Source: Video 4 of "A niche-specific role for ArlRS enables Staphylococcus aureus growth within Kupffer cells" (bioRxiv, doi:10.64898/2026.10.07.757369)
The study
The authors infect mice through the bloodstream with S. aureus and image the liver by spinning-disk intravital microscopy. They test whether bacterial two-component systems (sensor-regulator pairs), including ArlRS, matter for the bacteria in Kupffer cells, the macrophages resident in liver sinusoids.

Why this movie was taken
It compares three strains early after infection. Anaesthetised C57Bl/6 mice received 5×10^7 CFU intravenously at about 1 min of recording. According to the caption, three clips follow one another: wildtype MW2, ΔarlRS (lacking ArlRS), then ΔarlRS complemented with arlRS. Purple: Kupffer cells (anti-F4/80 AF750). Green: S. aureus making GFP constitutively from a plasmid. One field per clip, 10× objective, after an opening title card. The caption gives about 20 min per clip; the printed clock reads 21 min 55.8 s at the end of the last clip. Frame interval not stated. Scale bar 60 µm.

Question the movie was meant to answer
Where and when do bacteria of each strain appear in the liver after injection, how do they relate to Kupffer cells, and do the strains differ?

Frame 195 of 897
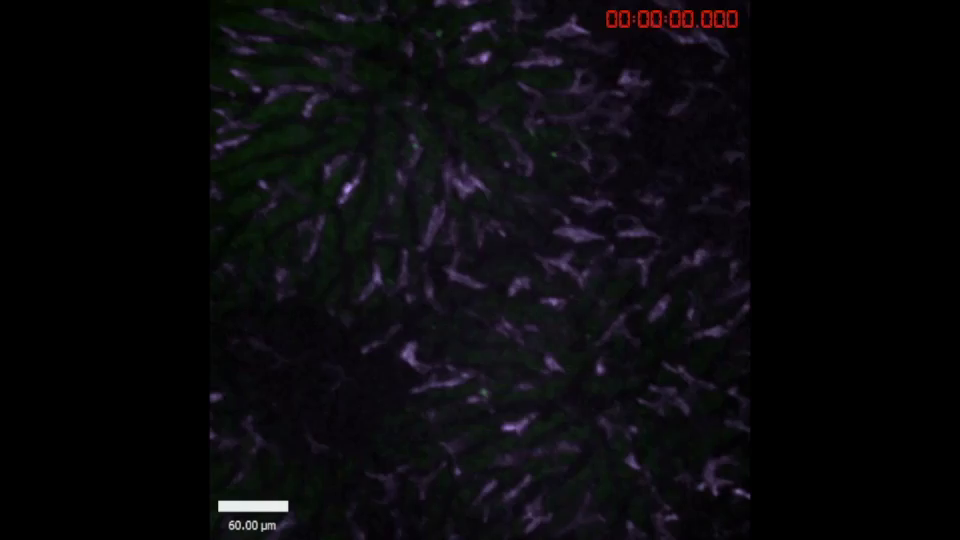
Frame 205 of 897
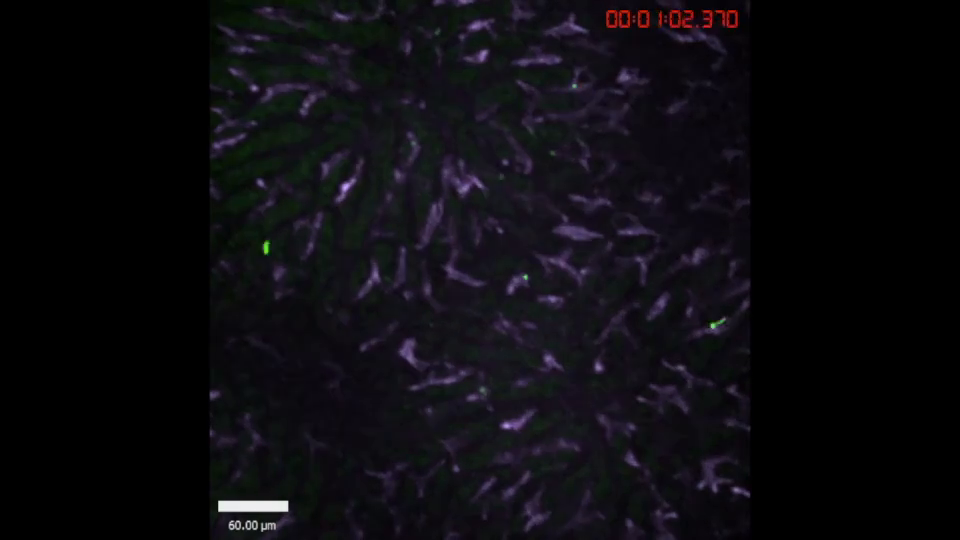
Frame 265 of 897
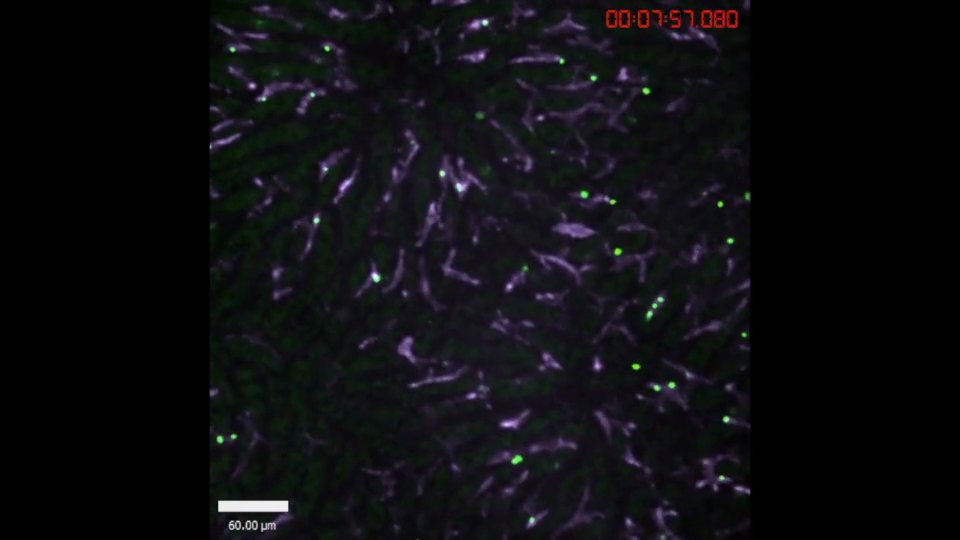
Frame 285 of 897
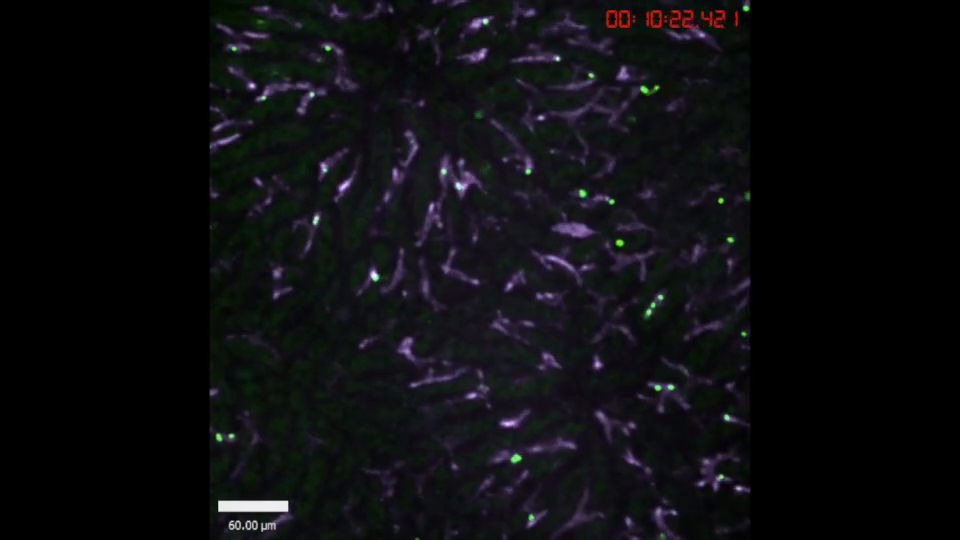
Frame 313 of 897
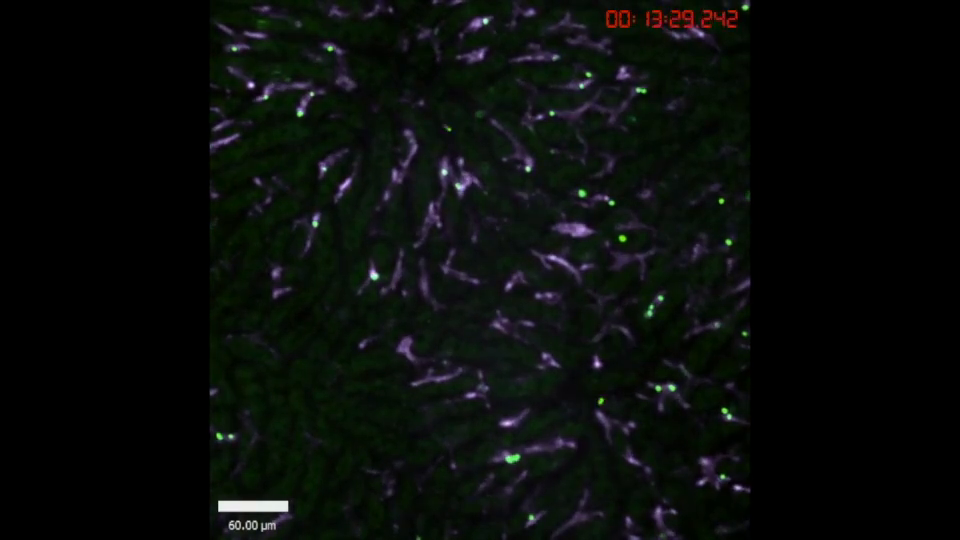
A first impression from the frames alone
The largest held GFP objects occur with wildtype and complemented bacteria; ΔarlRS foci look smaller and more uniform. Seen: wildtype has several large or lobed foci and the complemented clip has a very large clump that seems to roll and then arrest, while most ΔarlRS foci are small, single or paired spots. Known from other work: ArlRS, through MgrA and large surface proteins, is needed for normal clumping in plasma or with fibrinogen. Inference: the early strain difference may lie in the size of what is captured, not in whether it is captured. The macrophage would then receive a different load per event, which could affect later survival. One field per strain and different display settings make this weak.

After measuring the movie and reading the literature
Mutant bacteria looked smaller on arrival, cause untested
In this movie the largest bacterial spots caught in the liver are wildtype or repaired bacteria and the mutant's spots are dimmer, but with one mouse field per strain this could be brightness or field variation rather than less clumping.

Kupffer cells catch bacteria from blood within minutes. The first reader noticed that the largest green objects were wildtype or complemented S. aureus and asked whether ArlRS, needed for clumping in plasma, sets the size of what is caught.

The size part of the observation holds in these three fields; the uniformity part does not. My first test suggested that ΔarlRS arrivals could be as large as wildtype. Looking at each large object showed that this was wrong: the ΔarlRS mask joined two or three neighbouring foci. With touching foci split and tracked, the largest single arrival is 8,876 units in wildtype, 12,602 in complemented and about 5,400 in ΔarlRS. Wildtype medians are about twice those of ΔarlRS (p 0.0007-0.010). Complemented medians are 1.5-fold higher, not significant (p 0.09-0.22). Arrivals above 6,000 units are rare: 5 of 47, 2 of 40 and 0 of 20-24, pooled p=0.34. ΔarlRS is not less variable than wildtype.

These numbers do not show clumping. If some wildtype units were clumps and most were single cells, its distribution should have a longer tail relative to its median. Scaled to the median, the distributions agree. A single brightness or focus factor would do the same, although tissue background is similar and cultured GFP levels are nearly equal. Half-maximum area is also about 1.2-fold larger in the other two strains, which keeps clumping possible.

Two ways of making a large object are visible. The lobed wildtype cluster grew by additions at one place. Others arrived whole, including the complemented clump. Only 3 of 8 large wildtype objects had a large later addition, so serial capture is not the main cause.

Video 3 gives no support: ΔXV, which lacks ArlRS among many systems, has no consistent shortage of relatively large foci.

The paper plots early capture as counts, equal among strains, and reports size only from 8 hours, attributing it to replication. ArlRS control of clumping is known; small wildtype clumps in activated mesenteric vessels, absent with the mutants, were reported. The suggested link to survival is weak: removing Ebh, SraP and SasG restores clumping to an MW2 mgrA mutant but did not restore liver burden here.

I favour clip-wide brightness, focus and field variation between single mice (60%), with true ArlRS-dependent arrival size at about 30%. Raw data from several mice, and images of each inoculum in plasma, are needed to decide.

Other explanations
1. ArlRS-dependent clumping gives larger units on arrival (about 30%). For: several WT foci and one complemented clump arrive large and whole; ΔarlRS cannot agglutinate in plasma in vitro (PMC3868527). Against: no change in distribution shape, complemented median not significantly above ΔarlRS, ΔXV not poorer in large foci.
2. Serial capture at shared sites as the main cause (about 10%). For: the lobed WT cluster. Against: only 3 of 8 large WT objects show a large later step, and the single-focus arrival difference remains. I earlier gave this too much weight.
3. Dimmer GFP per ΔarlRS cell. Flow cytometry is nearly equal (about 17,500 vs 18,000, one bar each, by eye), but in culture, not in this inoculum; complemented strain not plotted there.
4. Clumps in some inocula only. No dispersal or imaging step found in Methods; cannot be excluded.
5. Growth after capture: unlikely, because large foci appear within minutes.

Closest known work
PMC6548404 (opened, passages), nearest in vivo: intravital imaging showed small WT clumps and single bacteria adhering in activated small mesenteric vessels, none with ΔarlRS or ΔmgrA; large clots still partly seen with ΔarlRS. Strain LAC, activated or injured vessels, not Kupffer cells.
PMC3868527 (opened, passages): ΔarlRS does not agglutinate in human plasma or fibrinogen because Ebh/GSSP is de-repressed; MW2 ΔarlRS attenuated in rabbit endocarditis. No liver capture.
PMC4856396 (opened, passages): MgrA acts below ArlRS; MW2 mgrA ebh sraP sasG clumps like wildtype.
PMC4389265 (abstract only): Kupffer cells take up most S. aureus at once; no ArlRS comparison.
Left as new, if real: size of captured units on Kupffer cells by ArlRS status. Not found in four searches.

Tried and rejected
Connected-object arrival test: rejected after a check showed that the mask of the largest ΔarlRS object joined separate foci; some WT and complemented masks did the same. Single-frame tests: disagree between strain pairs. Serial capture as general explanation: rejected by counts. Absolute comparison in Video 3: rejected for different magnification; one ΔXV half-maximum ratio of 11.4 at the low threshold is unstable (2.3 at the high one). Cocci per focus: no single-coccus standard in display-scaled images. Positive check: the split-focus test ranks the complemented clump first.

